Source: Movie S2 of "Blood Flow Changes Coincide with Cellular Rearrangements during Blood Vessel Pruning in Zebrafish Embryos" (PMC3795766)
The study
The authors film the developing eye vasculature of living, anaesthetised zebrafish embryos to learn what endothelial cells do while a young vessel network is remodelled and some connections are pruned.

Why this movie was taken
It follows single endothelial cells in two vessels labelled in the frames, the Cranial Division of the Internal Carotid Artery (CrDI) and the Nasal Ciliary Artery (NCA). Embryos are unmanipulated apart from labelling: Tg(kdrl:cytobow1.0); Tg(HSP:Cre), heat-shocked at 90% epiboly so that Cre recombination gives endothelial cells different fluorescent proteins. Distinct cells are false-coloured green and magenta; the colours tell cells apart and do not report cell type or activity. Single panel, confocal stacks every 15 min, 34.5 to 40 hours post fertilization, 28.5°C. Some nearby vessels may have been cropped away. Many movie frames are repeats, and text labels and arrows were added by the authors. The exact orientation is not stated. Scale bar 10 µm.

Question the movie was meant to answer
How are individual endothelial cells arranged in the CrDI and NCA, and does that arrangement change over time?

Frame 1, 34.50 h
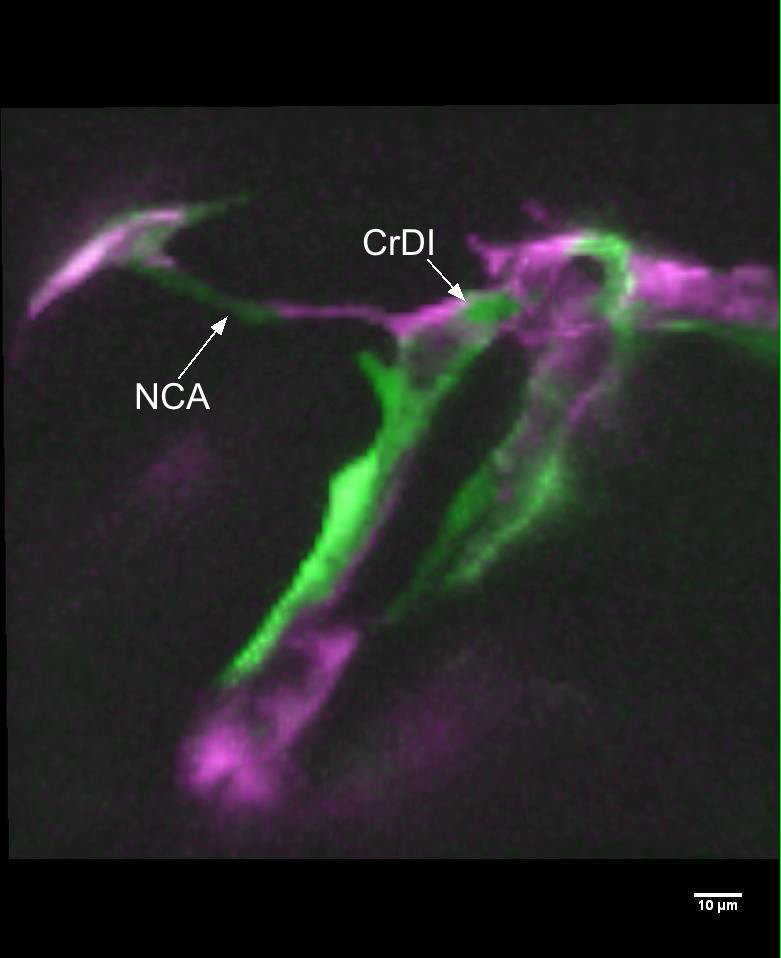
The developing eye is supplied by a small network of endothelial tubes, and this movie asks how individual cells build two of them, the CrDI and the NCA. Endothelial cells line the lumen and hold together through junctions. In other vessels they can wrap a lumen side by side, or line up in single file, each enclosing the lumen alone. Young networks are remodelled by cells migrating, changing shape and exchanging neighbours, often in response to flow; pruning removes some connections. Mosaic labelling makes this visible, although neighbours sharing a label cannot be separated and unlabelled cells are missed.

At 34.5 h the two vessels are built differently. In the CrDI, differently labelled cells run alongside each other, with a long, strongly labelled cell on the NCA-facing side and a thin strip of another opposite, so its wall is probably multicellular. Dim space enclosed by labelled wall near the NCA junction suggests a lumen. The NCA is only a few micrometres wide, and two labels meet end to end along it, suggesting serial cells; whether it is open or perfused cannot be judged. Below the junction, a CrDI cell extends a short, blunt process into the avascular space, perhaps a migratory protrusion or the stub of a connection.

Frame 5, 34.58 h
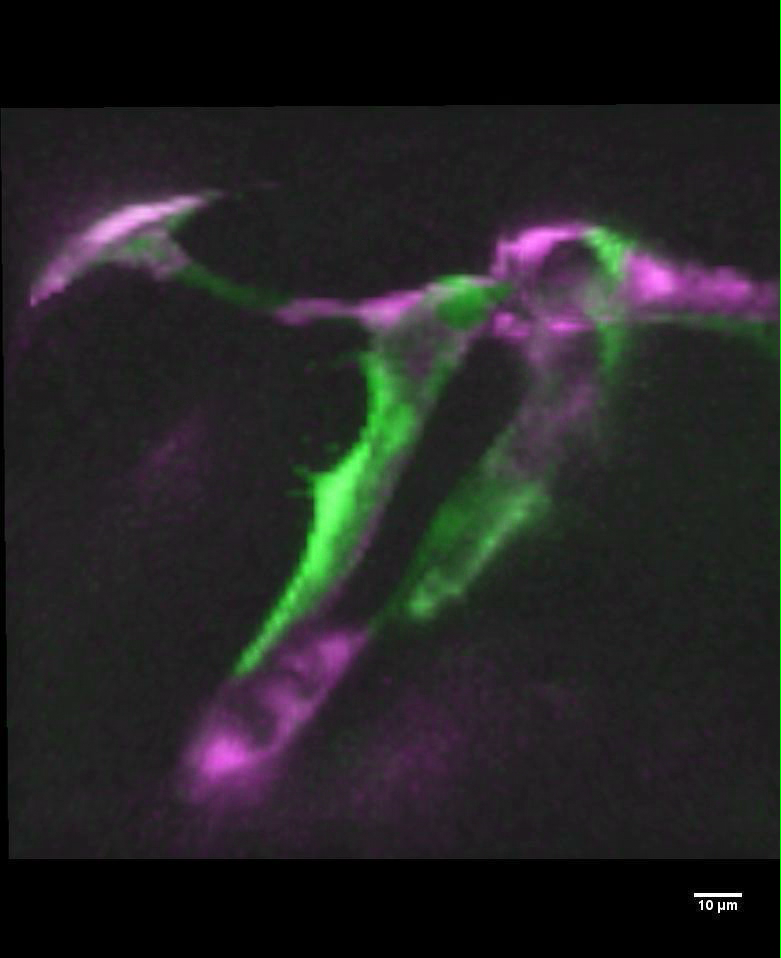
The two vessels keep their different cell arrangements while the cells within them reshape. The CrDI cell's process beside the NCA junction first becomes slimmer and curves toward the junction, then lies along the CrDI wall as the gap between them closes. This favours a motile protrusion over the stub of a lost connection. The cell is probably spreading along its neighbours and being drawn into the wall, perhaps helped by widening of the tube there, although a small tilt of the tissue could also hide the gap. Farther along, the same cell's outer bulge now bears fine spikes, probably actin-based filopodia.

The NCA cell next to the CrDI thickens and its base broadens, while its end-to-end meeting with the outer NCA cell stays in nearly the same place. Its shape has therefore changed without clear neighbour exchange, and an NCA lumen still cannot be shown. Two new stacks appear, so at one per 15 min these changes probably took about 30 min, longer than the labels imply.

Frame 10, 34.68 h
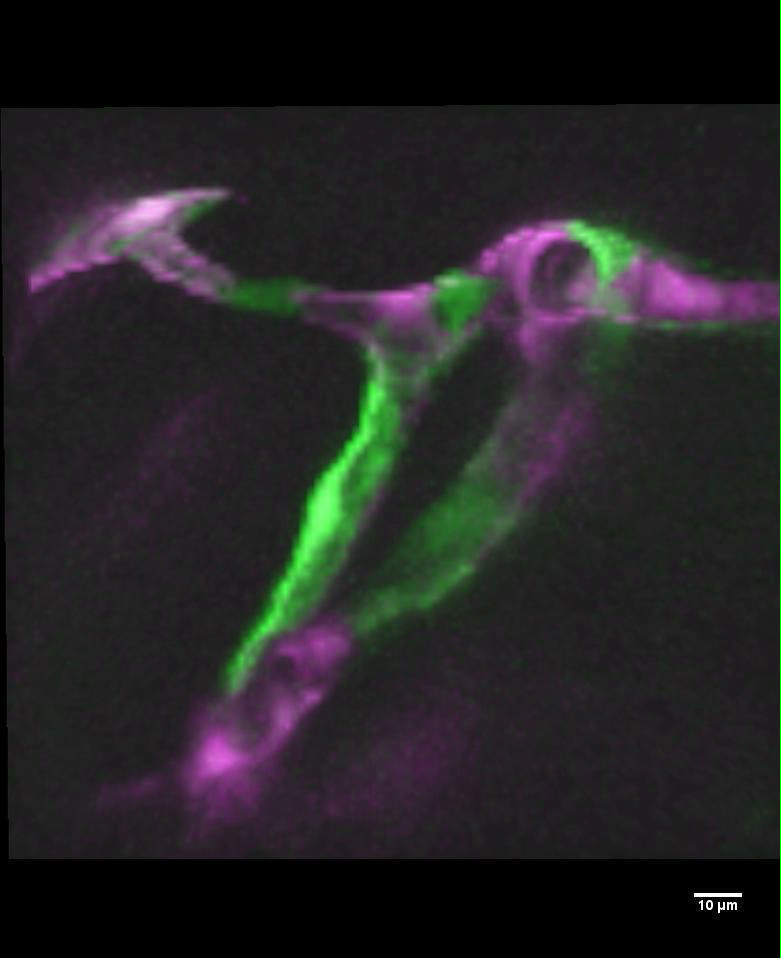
The NCA is probably changing from a thin link into an open tube, while its cells stay in single file. The outer NCA cell first looks thread-like, then thickens to roughly twice its earlier width as its visible stretch shortens. Next to it, the NCA cell at the CrDI now shows two labelled edges around a dimmer core, and so does the branch from the outer vessel, which has lengthened by about 10 µm toward the NCA. A lumen may be entering from both ends, perhaps pushed by blood pressure or made within the cells. The outer NCA cell itself shows no clear hollow, and no flow is visible.

In the CrDI, the long cell loses its spikes and its outer bulge flattens, so it has probably stopped probing and lies smoother in the wall. The differently labelled strip still runs beside it, so the multicellular arrangement holds. Across the avascular gap, a cell of the parallel vessel broadens its contact with the lower CrDI, where a faint link already existed.

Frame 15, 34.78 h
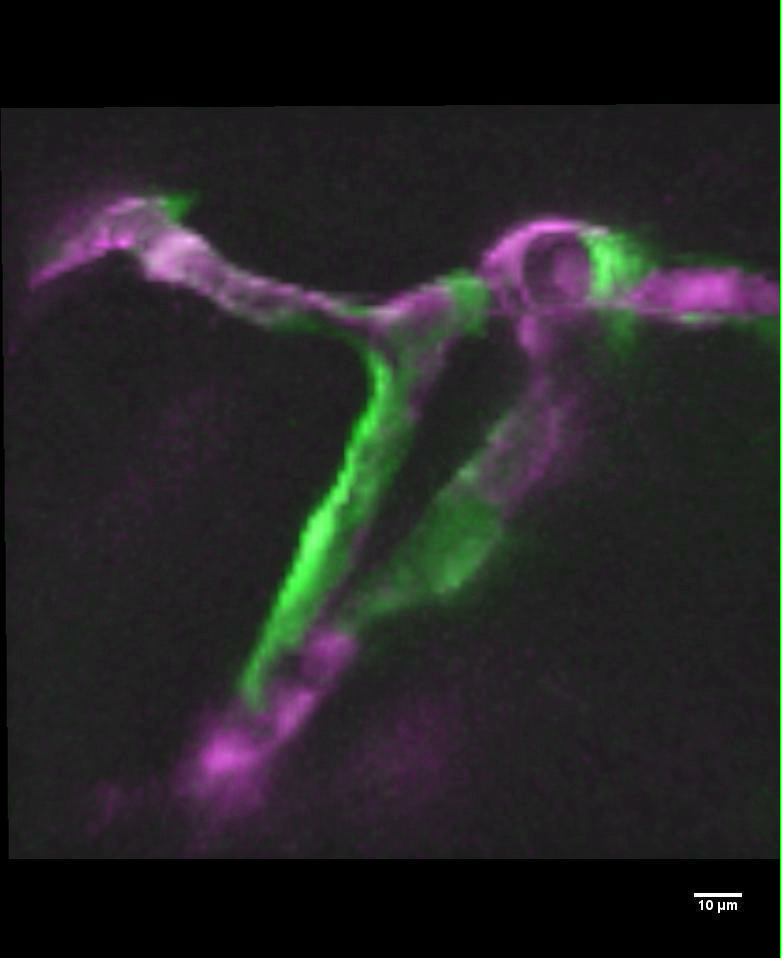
The NCA is moving from single-file cells toward cells lying side by side, so the earlier view that its serial arrangement was holding needs revising. The outer NCA cell, which spanned the whole width of the vessel, thins to a faint strip along the lower side. Above it, the outer-branch cell, which carries a mixture of both labels, advances and meets the inner NCA cell beside the CrDI, closing the stretch of about 12 µm that had separated them. The inner cell probably still forms the upper wall nearest the CrDI, but its label overlaps the outer-branch cell's and their boundary is soon lost. The cells have probably slid past one another, so that the two end cells join above the one between them; this would let several cells enclose one lumen. The lower strip now meets the upper end of the long CrDI cell, so that cell may also be reaching into the NCA; their shared label hides the boundary.

The paired edges around a dim core extend roughly 10 µm farther inward, but the stretch at the CrDI stays very narrow, so a continuous lumen is unproven.

In the CrDI, the long cell briefly regrows spikes and then smooths again, so its probing had only paused. Its side-by-side wall persists.

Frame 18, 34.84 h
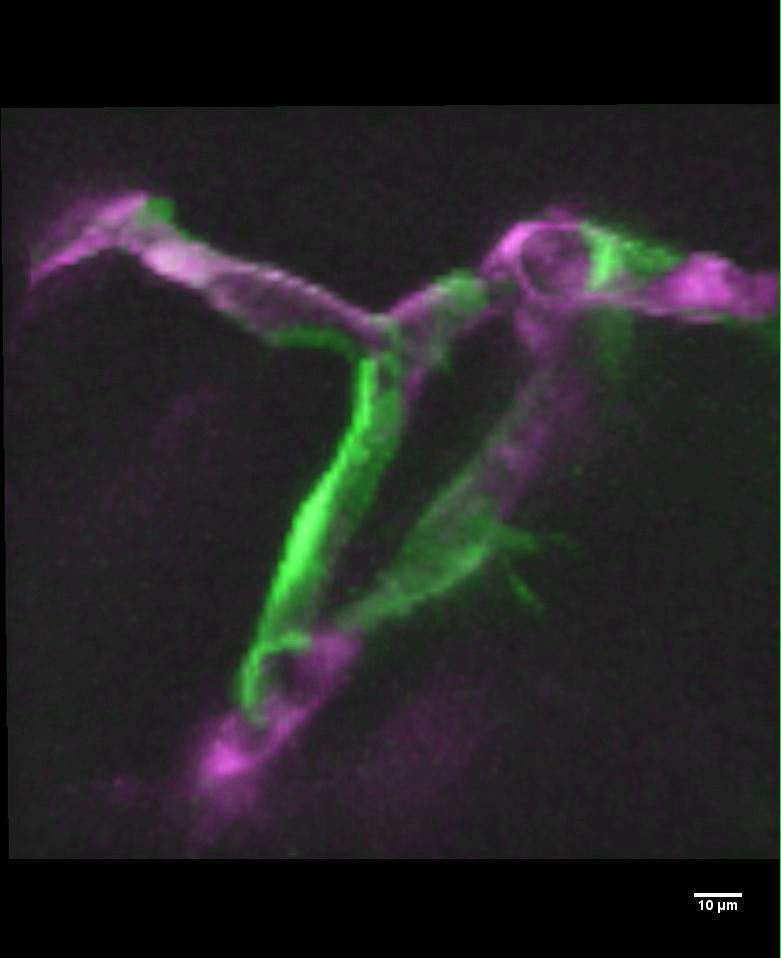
The NCA is opening into a wider tube whose wall is shared by at least two cells, which strengthens the case for a change from single file to side-by-side cells. In one new stack, its inner half roughly doubles in width. A dim core, probably lumen, now reaches almost to the CrDI, with the outer-branch cell, perhaps joined near the CrDI by the inner NCA cell, forming the upper wall and the differently labelled cell the lower. Blood pressure entering a newly connected lumen could inflate it this fast, but no flow is visible and the junction stays narrow.

The lower NCA strip now ends at a sharp step in brightness against the long CrDI cell, so it is more likely a separate cell than that cell's extension, as I suggested earlier.

The lower end of the long CrDI cell arches across the vessel and, with its differently labelled neighbour, borders a dim space, so the CrDI remains multicellular. In the parallel vessel, a cell slims and extends filopodia-like spikes away from the CrDI, probably probing the surrounding tissue.

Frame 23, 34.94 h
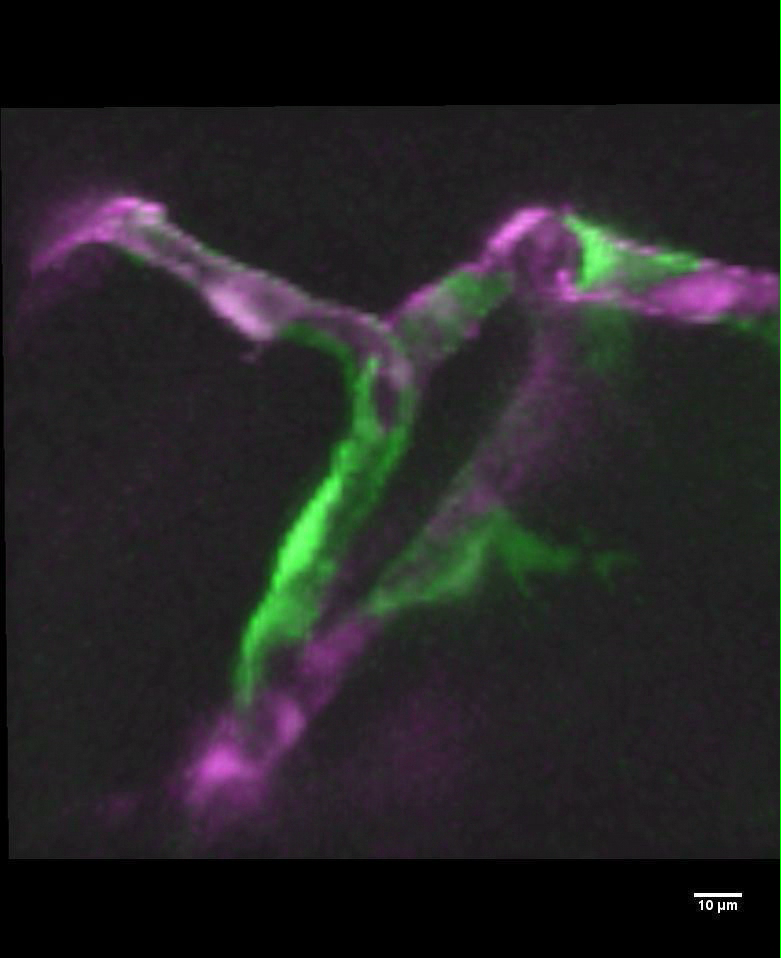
The NCA is probably joining its lumen to the CrDI's, as the narrow junction that remained at 34.84 h opens. The change comes mainly in the second of two new stacks: the inner NCA first narrows to a little over half its new width, then the pinch becomes a smooth, wider bend, and dim core can be followed round it into a dim space enclosed by labelled CrDI wall. A cell with the outer-branch label, either that cell or the inner NCA cell, curves along the far side of this bend, while the differently labelled NCA cell lines the inner side and turns down beside the long CrDI cell. Differently labelled cells thus line both sides, extending side-by-side organisation across the junction. Flow remains unseen.

The outer-branch cell's thick, bright part, probably its cell body, shifts about 15 µm toward the CrDI, suggesting inward migration. The outer NCA first widens, then narrows again, so its calibre is not yet stable.

The long CrDI cell loses its lower arch, but the CrDI stays multicellular. The parallel vessel's spiky cell gathers its spikes into a broader, longer protrusion, so its probing is continuing.

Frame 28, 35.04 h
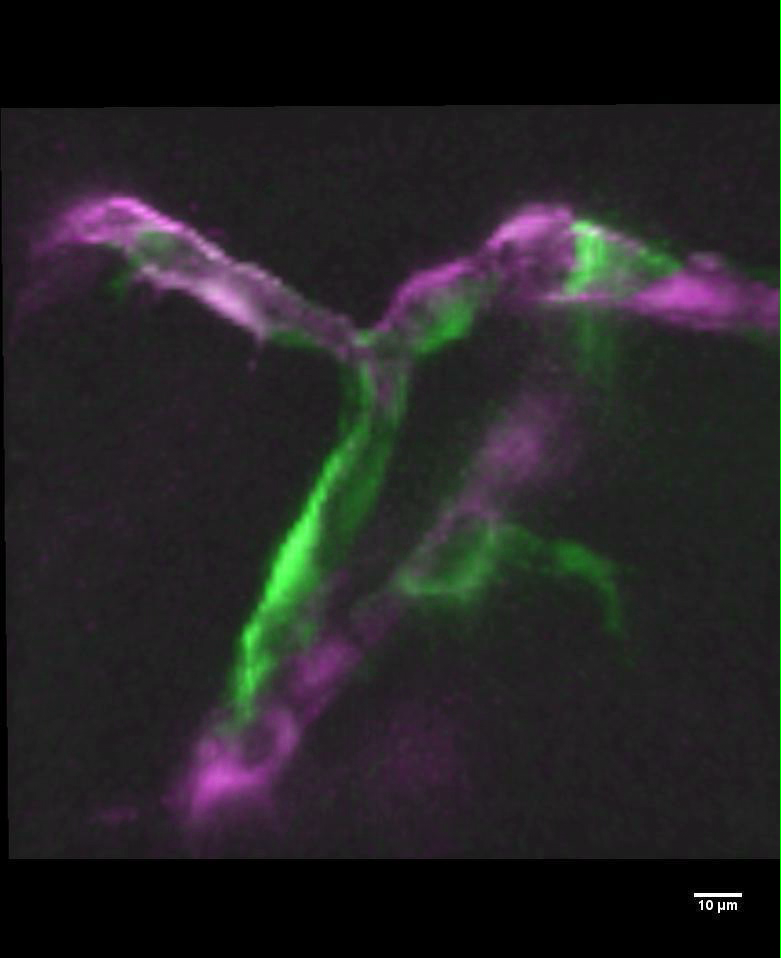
The NCA keeps its side-by-side cells, but its newly opened connection to the CrDI narrows again. Over two new stacks, the smooth bend becomes a sharp, tight corner and the dim space just inside the CrDI shrinks, while the outer NCA widens between paired edges. The joined lumen I inferred at 34.94 h is therefore not yet stable; perhaps pressure is still fluctuating, or the cells are pulling the junction into a new shape. Wall with the outer-branch label still reaches into the CrDI, flanked by differently labelled wall, so both vessels remain multicellular. The outer-branch cell's thick part also sends out a fine, branched process of about 10 µm, probably a filopodium, then almost entirely withdraws it.

In the parallel vessel, the probing cell extends a longer, hooked protrusion as its body draws away from the lower CrDI, leaving only a faint link. Its body now rings a dim core, possibly lumen. The link may be weakening, but a break is not shown.

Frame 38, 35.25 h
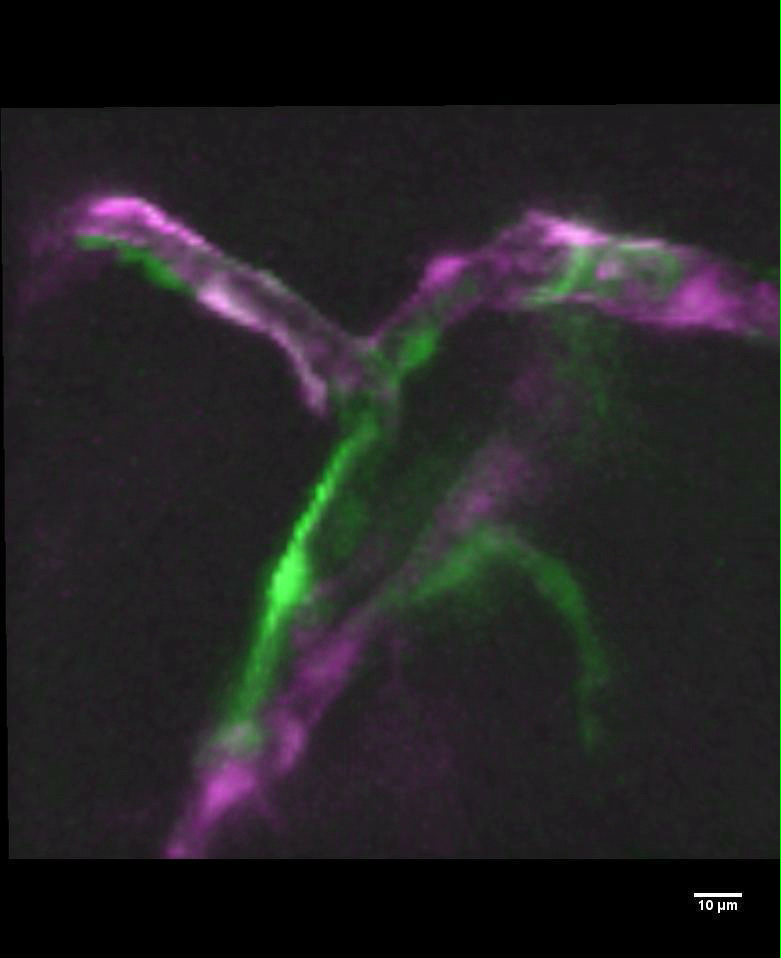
The NCA is consolidating into an even tube while its cells keep rearranging around the lumen. Over four new stacks (about an hour), a dim core bordered by labelled wall becomes traceable along most of the vessel, and the junction, tight at 35.04 h, broadens again. That narrowing was therefore temporary, though flow remains unseen.

The outer-branch cell pushes a small protrusion along the inner side of the bend, then extends it about 10 µm toward the CrDI, where the differently labelled NCA cell had formed the edge. It now borders both sides of the inner NCA, so it may be wrapping the lumen locally; the other label persists at the junction and along the outer NCA.

The upper part of the long CrDI cell thins to a narrow strip with faint wall opposite, perhaps flattening as the tube widens. In the parallel vessel, the probing cell loses its ring-like core and advances its protrusion roughly 20 µm, while its base again tapers onto the lower CrDI, weakening my suggestion that this link was being lost.

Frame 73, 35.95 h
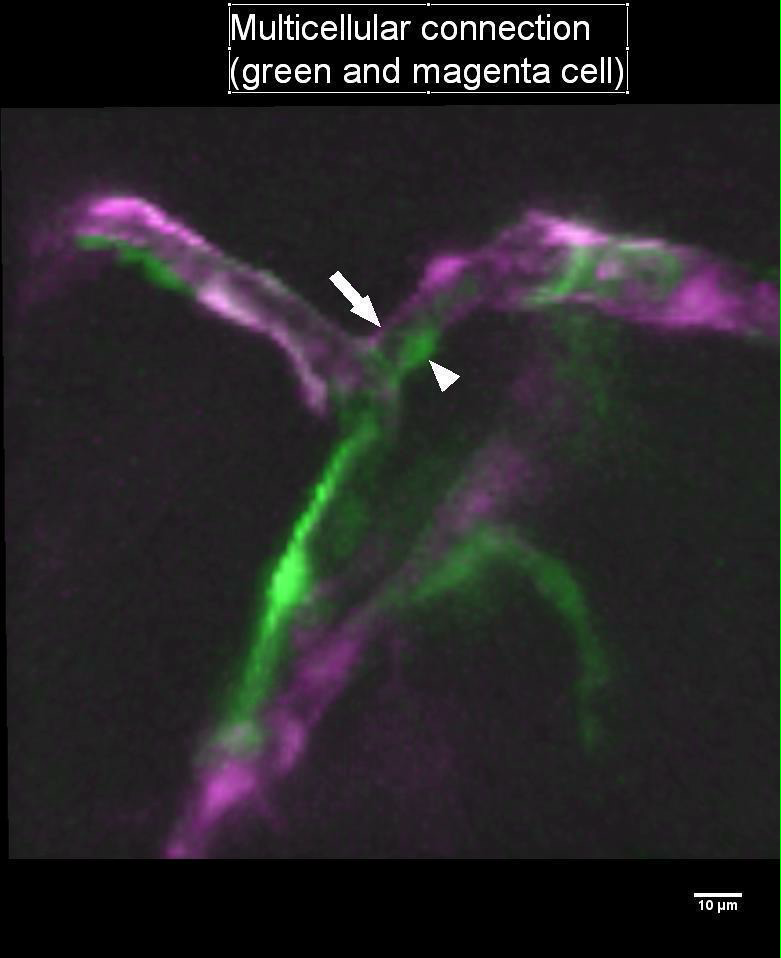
The vessels show no further rearrangement here: every cell keeps its outline and label because a single stack is held while the authors annotate it, so this interval says nothing about how stable the cells are.

The annotation does identify a multicellular connection, in the short stretch that leaves the junction on the side away from the NCA, probably part of the CrDI. One cell forms a thin wall on its outer edge, while a differently labelled cell lies opposite, facing the avascular gap, with a compact thick part that may be its cell body. A dimmer core runs between them, probably lumen. Each cell would then enclose only part of that lumen, with lengthwise junctions sealing the two together. In other networks, pruning can involve such neighbours sliding apart until one cell alone spans the connection. This pair therefore gives a starting arrangement against which separation could be recognised; neither flow nor pruning is visible yet.

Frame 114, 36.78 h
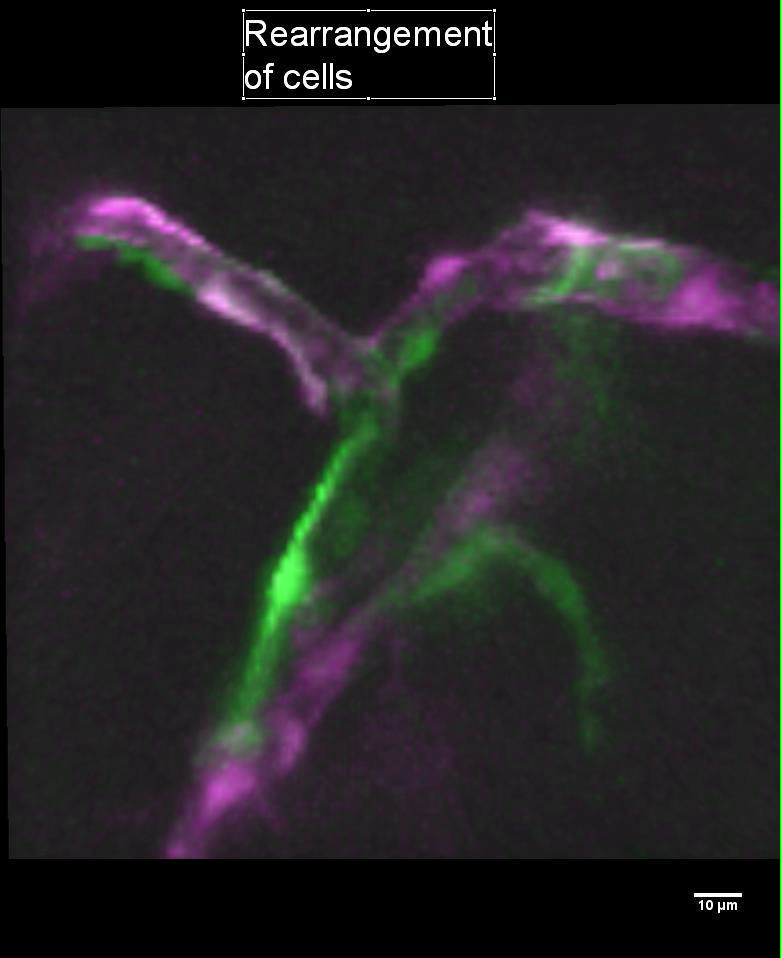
The cells again do not change, because the same stack is held: cell outlines are identical when both labels return at 36.78 h. The authors' caption announces a rearrangement, but none has happened yet.

Viewing one label alone does strengthen the multicellular reading of the short connection beyond the junction. The cell on its outer edge forms a thin wall there, but its label fades across the tube and is nearly absent where the second cell's thick part lies. It therefore does not visibly enclose the lumen alone, and the second cell probably completes the wall. Farther from the junction, the same label borders both sides of the tube, so the shared arrangement may be local.

The outer-branch cell's label also lines both sides of the inner NCA, which fits local wrapping, although a same-labelled neighbour could contribute. Its faint trace along the long CrDI cell could be weak co-expression or signal bleed-through.

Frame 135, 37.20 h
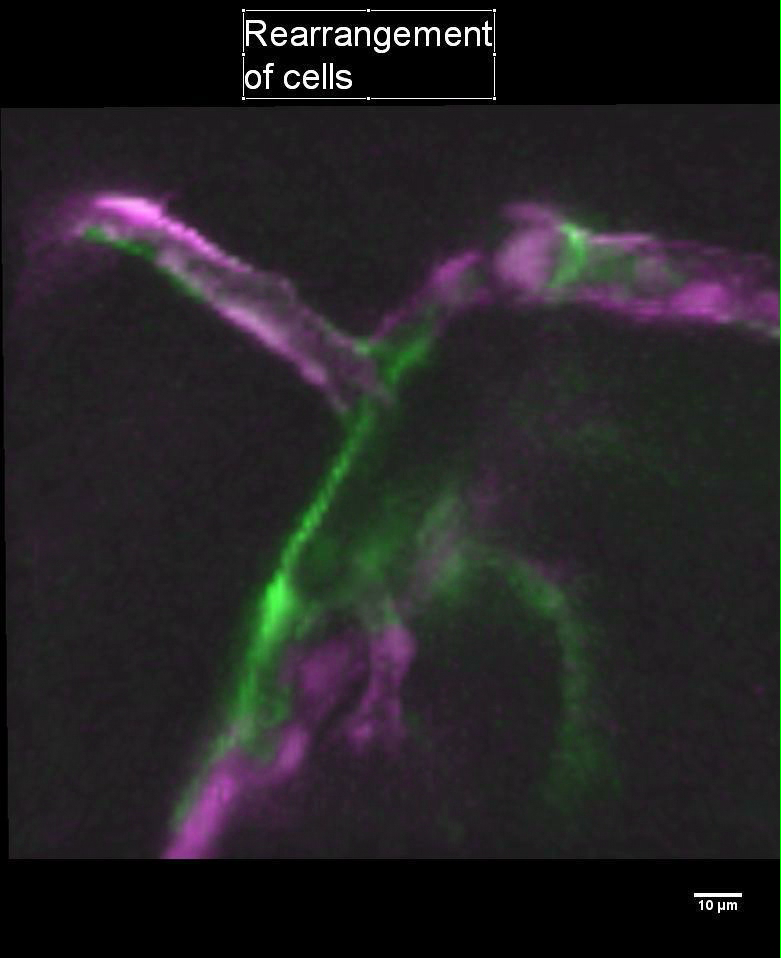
The short connection beyond the junction is probably thinning as its two cells slide apart, the first visible rearrangement since the annotated pause. Over four new stacks (about an hour), the outer-edge cell gathers into a thicker part toward the outer vessel and its wall near the junction becomes a fine strip. The second cell slims but stays at the junction end, so their shared length shortens. The pair is moving from side by side toward end to end, though some overlap persists. At its far end the connection narrows almost to a gap; a break is not proven, because a thin or dim bridge could be missed.

Where it meets the outer vessel, a cell rounds into a compact body about 12 µm across, perhaps before mitosis or after withdrawing from the connection; no division is seen.

The NCA meanwhile straightens, keeping a dim core between even walls down to the junction. The upper end of the long CrDI cell thins to a strip, and the wall opposite it can no longer be made out, so either that opening narrows or the opposite wall has become too thin or deep to see. Near the lower CrDI, a cell extends a branched process about 20 µm into avascular tissue.

